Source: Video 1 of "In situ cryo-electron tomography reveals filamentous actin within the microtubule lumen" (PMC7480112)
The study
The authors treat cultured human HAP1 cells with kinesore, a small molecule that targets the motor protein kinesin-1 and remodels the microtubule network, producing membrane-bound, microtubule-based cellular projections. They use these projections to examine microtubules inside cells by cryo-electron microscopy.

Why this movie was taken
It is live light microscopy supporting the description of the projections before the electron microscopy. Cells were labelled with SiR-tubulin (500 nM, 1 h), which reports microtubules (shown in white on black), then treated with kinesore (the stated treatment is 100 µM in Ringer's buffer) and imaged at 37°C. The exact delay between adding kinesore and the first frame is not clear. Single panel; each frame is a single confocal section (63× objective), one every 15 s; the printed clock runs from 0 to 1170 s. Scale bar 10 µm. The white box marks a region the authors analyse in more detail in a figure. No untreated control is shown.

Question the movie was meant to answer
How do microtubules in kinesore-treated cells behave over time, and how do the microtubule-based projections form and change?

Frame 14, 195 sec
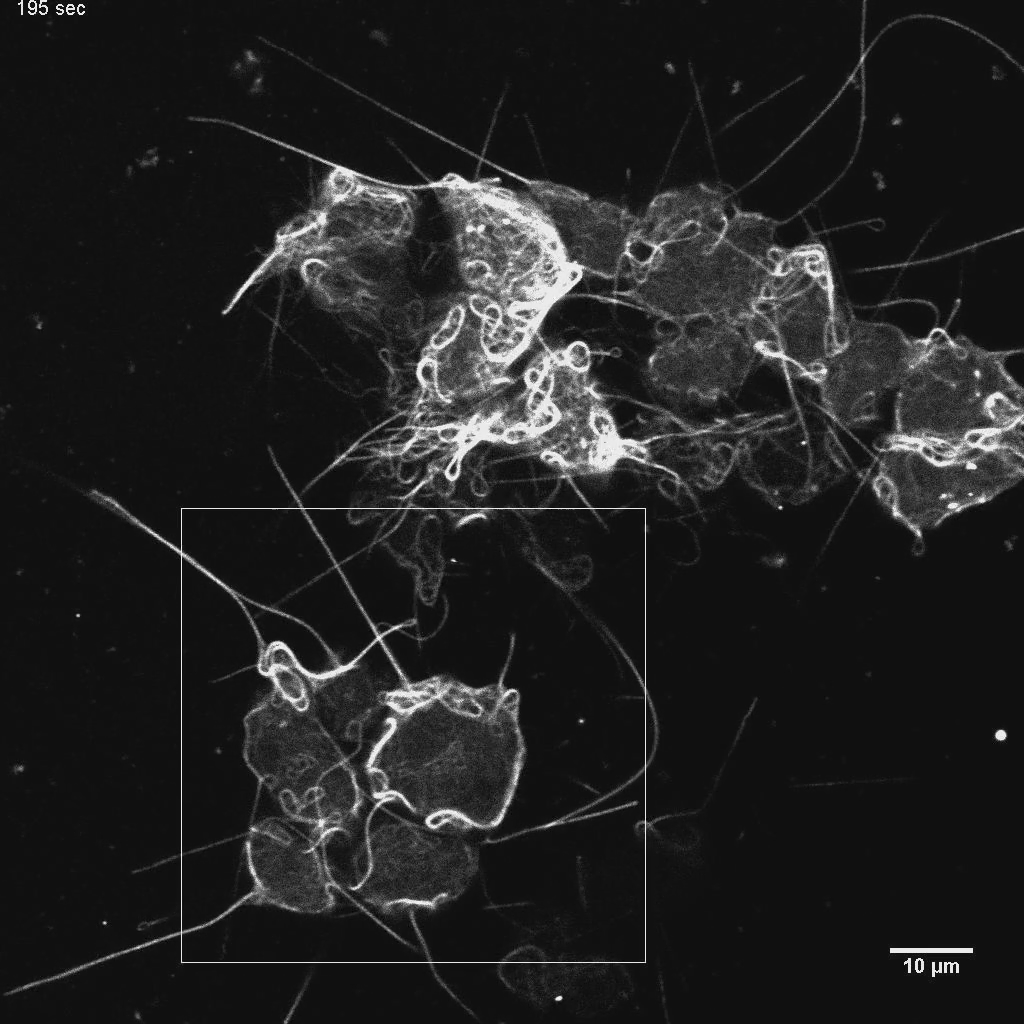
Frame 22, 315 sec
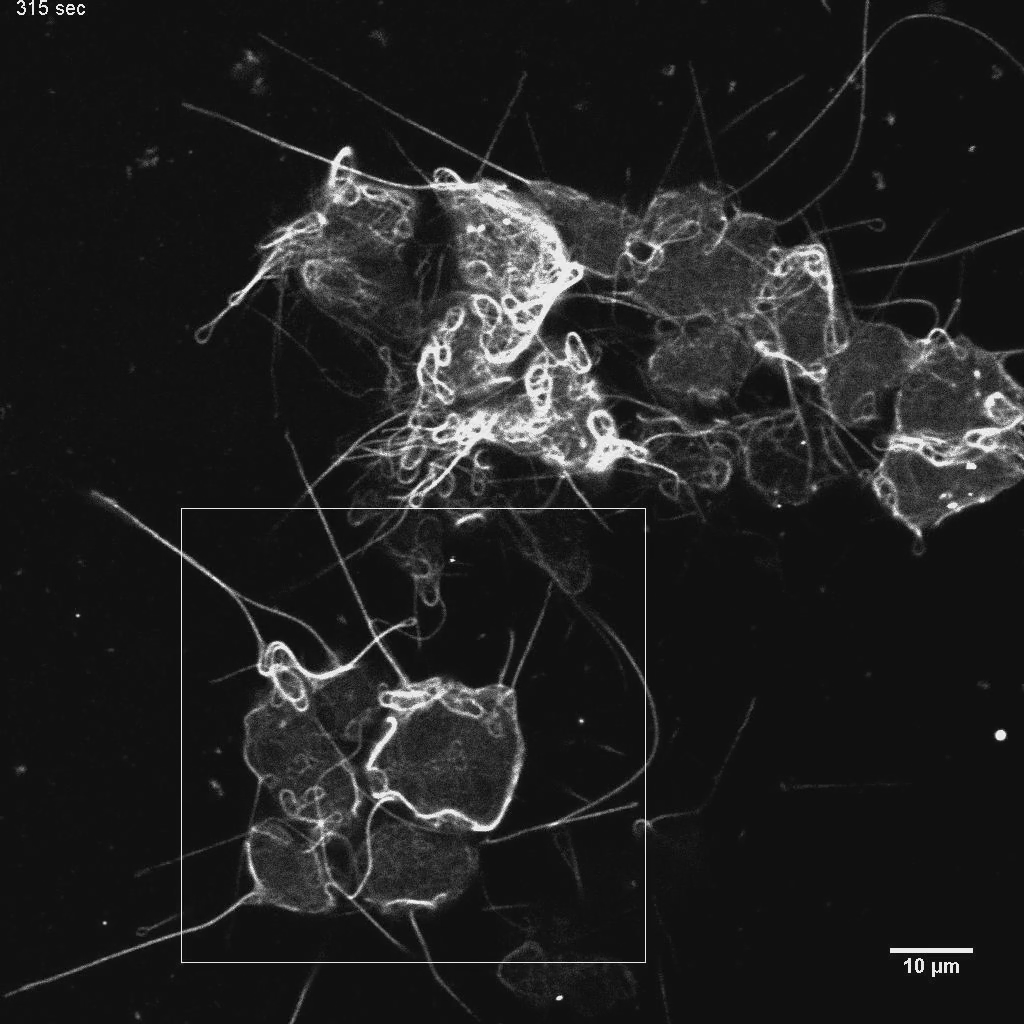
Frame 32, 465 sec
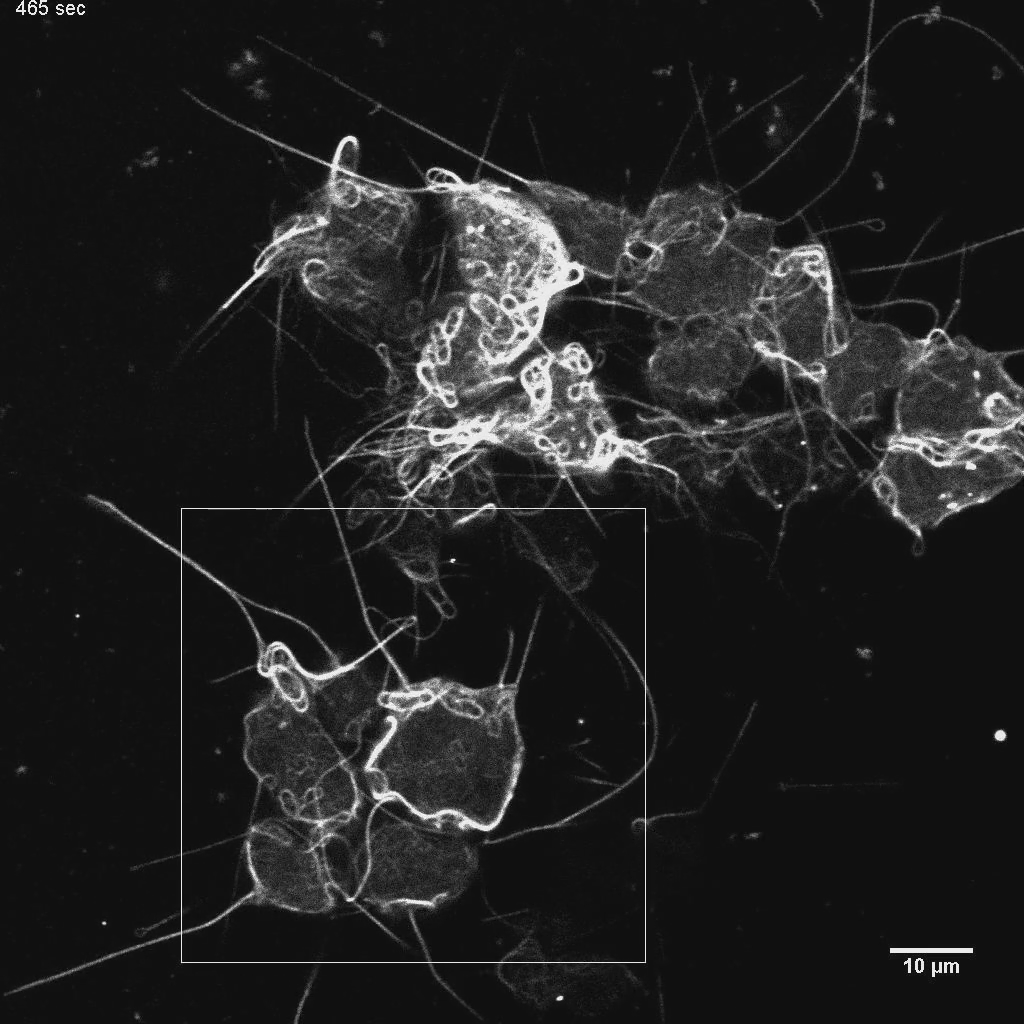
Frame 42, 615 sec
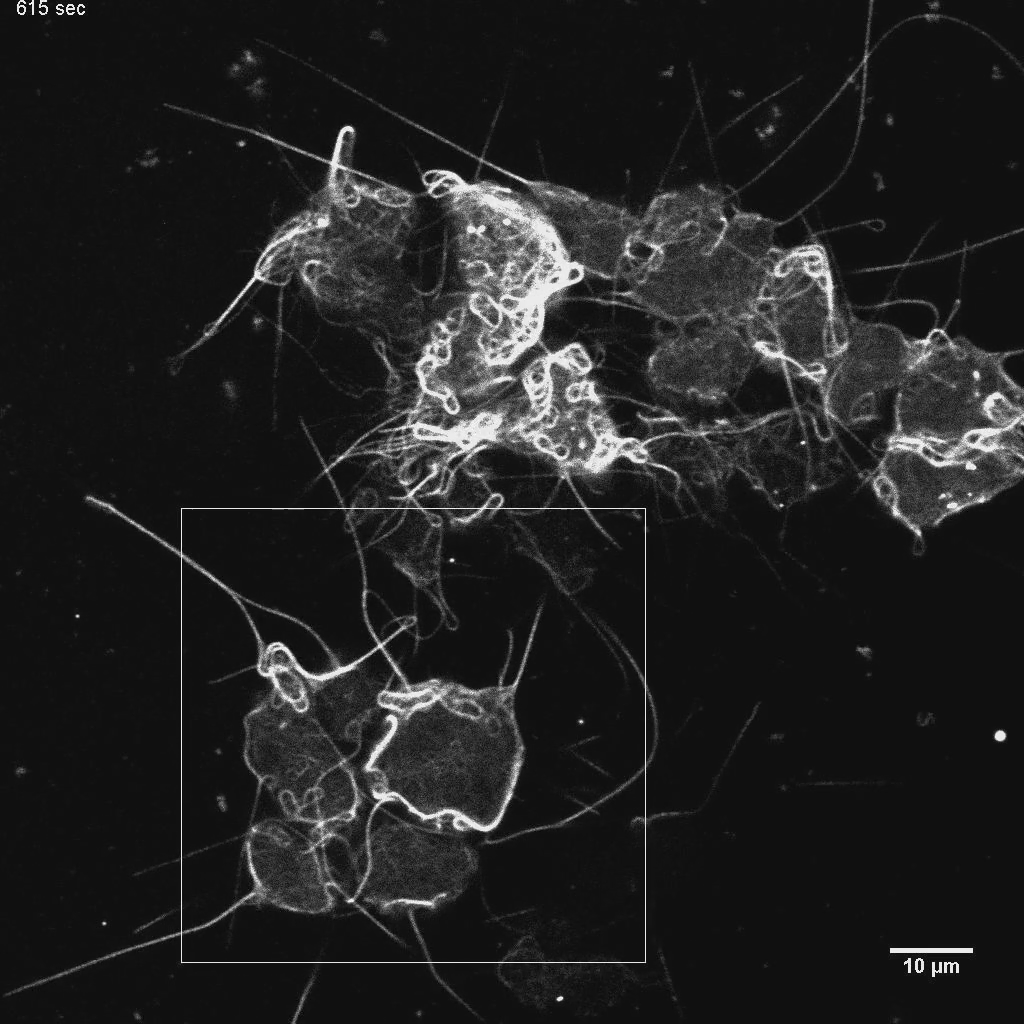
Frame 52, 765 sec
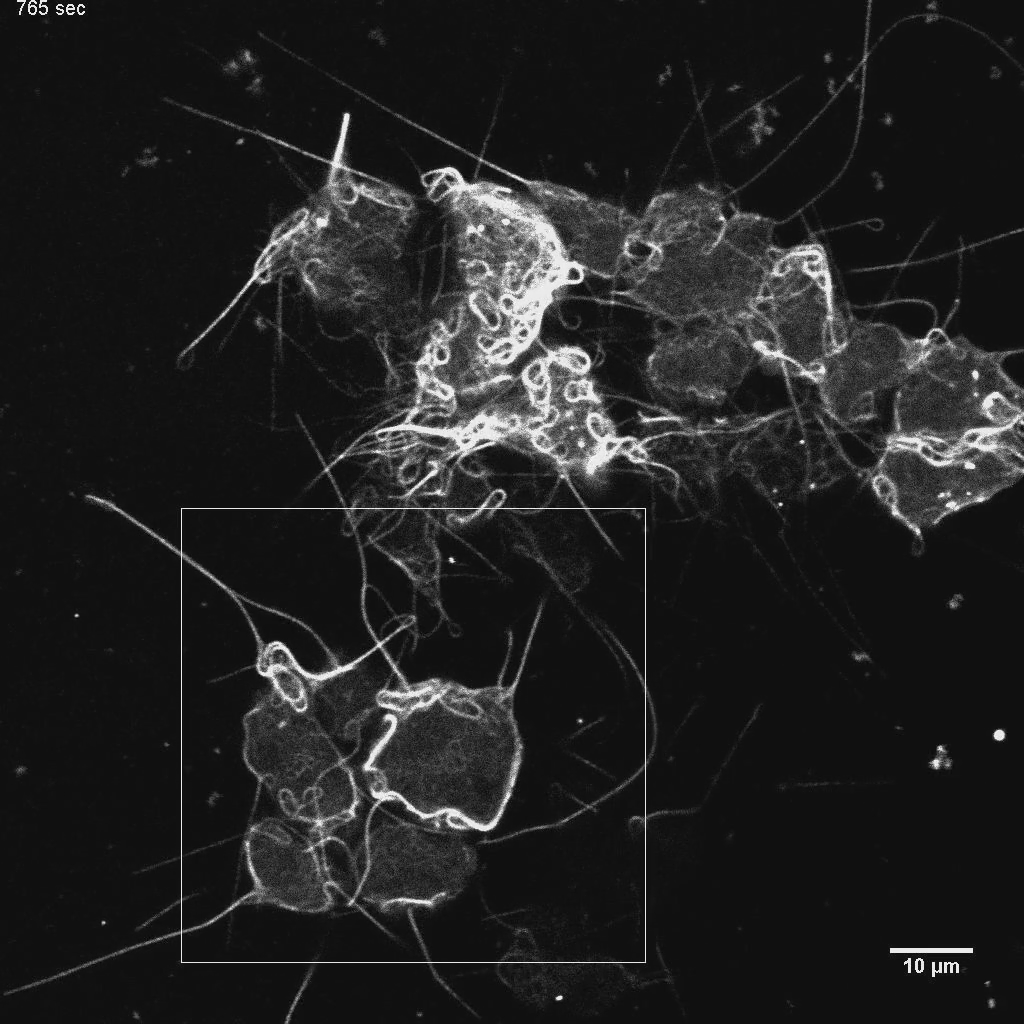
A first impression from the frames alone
Projections are led by a folded bundle (hairpin or closed loop). Seen: a closed end leads the left-edge shaft (frames 16-22), the round cell's new projection (about frame 16), hairpins from the lower mesh and the late outgrowth from the cage (frames 75-78). Known: polymer growth adds subunits at filament ends, so it does not readily make a folded leading end. Inference: curved, preassembled bundles are pushed out sideways by sliding or released bending, and the membrane tube must hold a tight bend. That bend is about a micrometre across, far tighter than the usual relaxed shape of microtubules. Filaments may be damaged or broken at the tip, which could matter for the cryo-EM material.

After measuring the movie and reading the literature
Drug-induced cell projections are often led by loops
In drug-treated human cells, five of seven newly extending projections we inspected had a folded microtubule bundle at the front, which the authors already describe, measure and link to strain on the microtubules in the same paper.

Kinesore makes HAP1 cells bundle and loop their microtubules and push them out as membrane-covered projections. The first reader noticed that projections are led by a fold rather than by free ends. This holds for 5 of 7 outgrowths I inspected in this one movie. In the round boxed cell a loop at the cell edge travels out as a lollipop (frames 13-18) at 0.15-0.19 µm/s. Folds also lead the left-edge shaft, a hairpin from the lower mesh, a late outgrowth from the bright cell and a cane-shaped outgrowth at the top of the left-edge cell. Two others lengthen with no resolved loop, one of them too dim to judge well. The statement must therefore be "often", not "always". Drift and frame faults are too small to matter.

What pushes the folds out is untested: there is no end marker, no marked tubulin, no kinesin-deficient or untreated live control. Extrusion of preassembled bent bundles is the best account. A fold exists before outgrowth, and in the one projection measured the shaft lengthens from 8.7 to 13.9 µm at roughly level tubulin signal (20.1-22.6k over frames 18-23). Against this, the signal falls to 16.8k when the tip pulls back at frame 24, then recovers by frame 30. In a single optical section that could be focus, or loss and regrowth. Damage at the bend is also untested. Curvature of about 1.4-2.7 per µm, from two outgrowths, is around the median at which kinesin-buckled microtubules broke in vitro (1.7 per µm), but bundles in cells may differ.

The finding belongs to the source paper. Its text says projections form by loop extrusion and cites this movie and earlier HeLa imaging. Figure S1B plots the same round-cell event, with rates of 0.15, 0.19 and 0.16 µm/s that my tracking closely reproduces, and a second addition of tubulin. The Discussion proposes that strain in tight loops transiently opens microtubules and lets actin in, which covers much of the reader's concern about the cryo-EM material. Figures 1, 2, 3 and S2 and Video 2 do not show an identified loop tip.

What is left is small: loop size, further examples and exceptions in the same field, and one event hinting that late extension is the fold straightening. A tomogram of an identified loop tip, with marks on both arms during outgrowth, would settle continuity and damage. Observation confirmed in narrowed form, interpretation partly supported, novelty low.

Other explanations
(a) Growth at the tip, the loop being an end that bent back on the membrane: about 12%. For: growth can reach 0.15-0.2 µm/s (established knowledge); 2 of 7 outgrowths have no resolved loop; signal regained at frames 24-30 could be regrowth. Against: fold present before outgrowth, and level signal at frames 18-23 (1 projection).
(b) Two separate bundles in one tube whose ends meet at the tip: about 7%; cannot be excluded by light microscopy. Against: smooth continuous outline at frames 16-19 and 76-78. The fifth outgrowth, with one bright and one dim arm, shows that the arms need not be equal.
(c) Imaging artefact: <1%. Loops persist, attach to shafts, and drift is small.
(d) How the loop disappears: straightening, closing to a tight hairpin, edge-on rotation or breakage. The round cell and the fifth outgrowth (bent, then straight) fit straightening or closing; the left-edge loop reopening fits rotation or reversible closing. None is proven; breakage is not seen.

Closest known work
Nearest, opened: PMC7480112 (source): same observation, cells and event. Left as new: loop size, four further folded outgrowths and two without a resolved loop in the same movie.
PMC13159159 (opened): kinesin-driven buckling damages and breaks microtubules at high curvature in vitro, with rare breakage of a looping microtubule in PtK2 cells; same stress idea, but single microtubules and no projections.
PMC6194603 (passages opened): states that proplatelet extension is driven by bundling and dynein-dependent sliding, not polymerisation, and that the bundle coils at the distal end and re-enters the shaft; different cell and motor.
Randall et al. 2017 PNAS: cited by the source for loop extrusion in HeLa cells; not found in searches, not opened.
PMC4739764 (abstract only): kinesin-1 sliding with minus ends pushing the axon tip; no hairpin.
PMC9730755 (start of abstract only): kinesin-1 clusters bend microtubule bundles in vitro.

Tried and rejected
Splice, bleaching, saturation and drift checks: a 4.3 px jump at frame 78 in one window was rejected because smaller windows gave 0.9 px or less. The first tip tracker with a fixed high threshold failed on the dim shaft (jumps between 8 and 3 µm) and was replaced. Hole detector kept only as a lower bound. Summed signal repeated with pre-event background removed and three window widths: frames 18-23 stay roughly level at the two wider widths (narrowest width 16.4-20.3k), but frame 24 falls, so strict conservation is rejected as a general statement. Rotation of the left-edge loop cannot be told from reversible closing in one section. "All projections are led by loops" was rejected: 2 of 7 inspected show none. Searches for other hairpin-tipped projections gave nothing closer; weak, given the index.

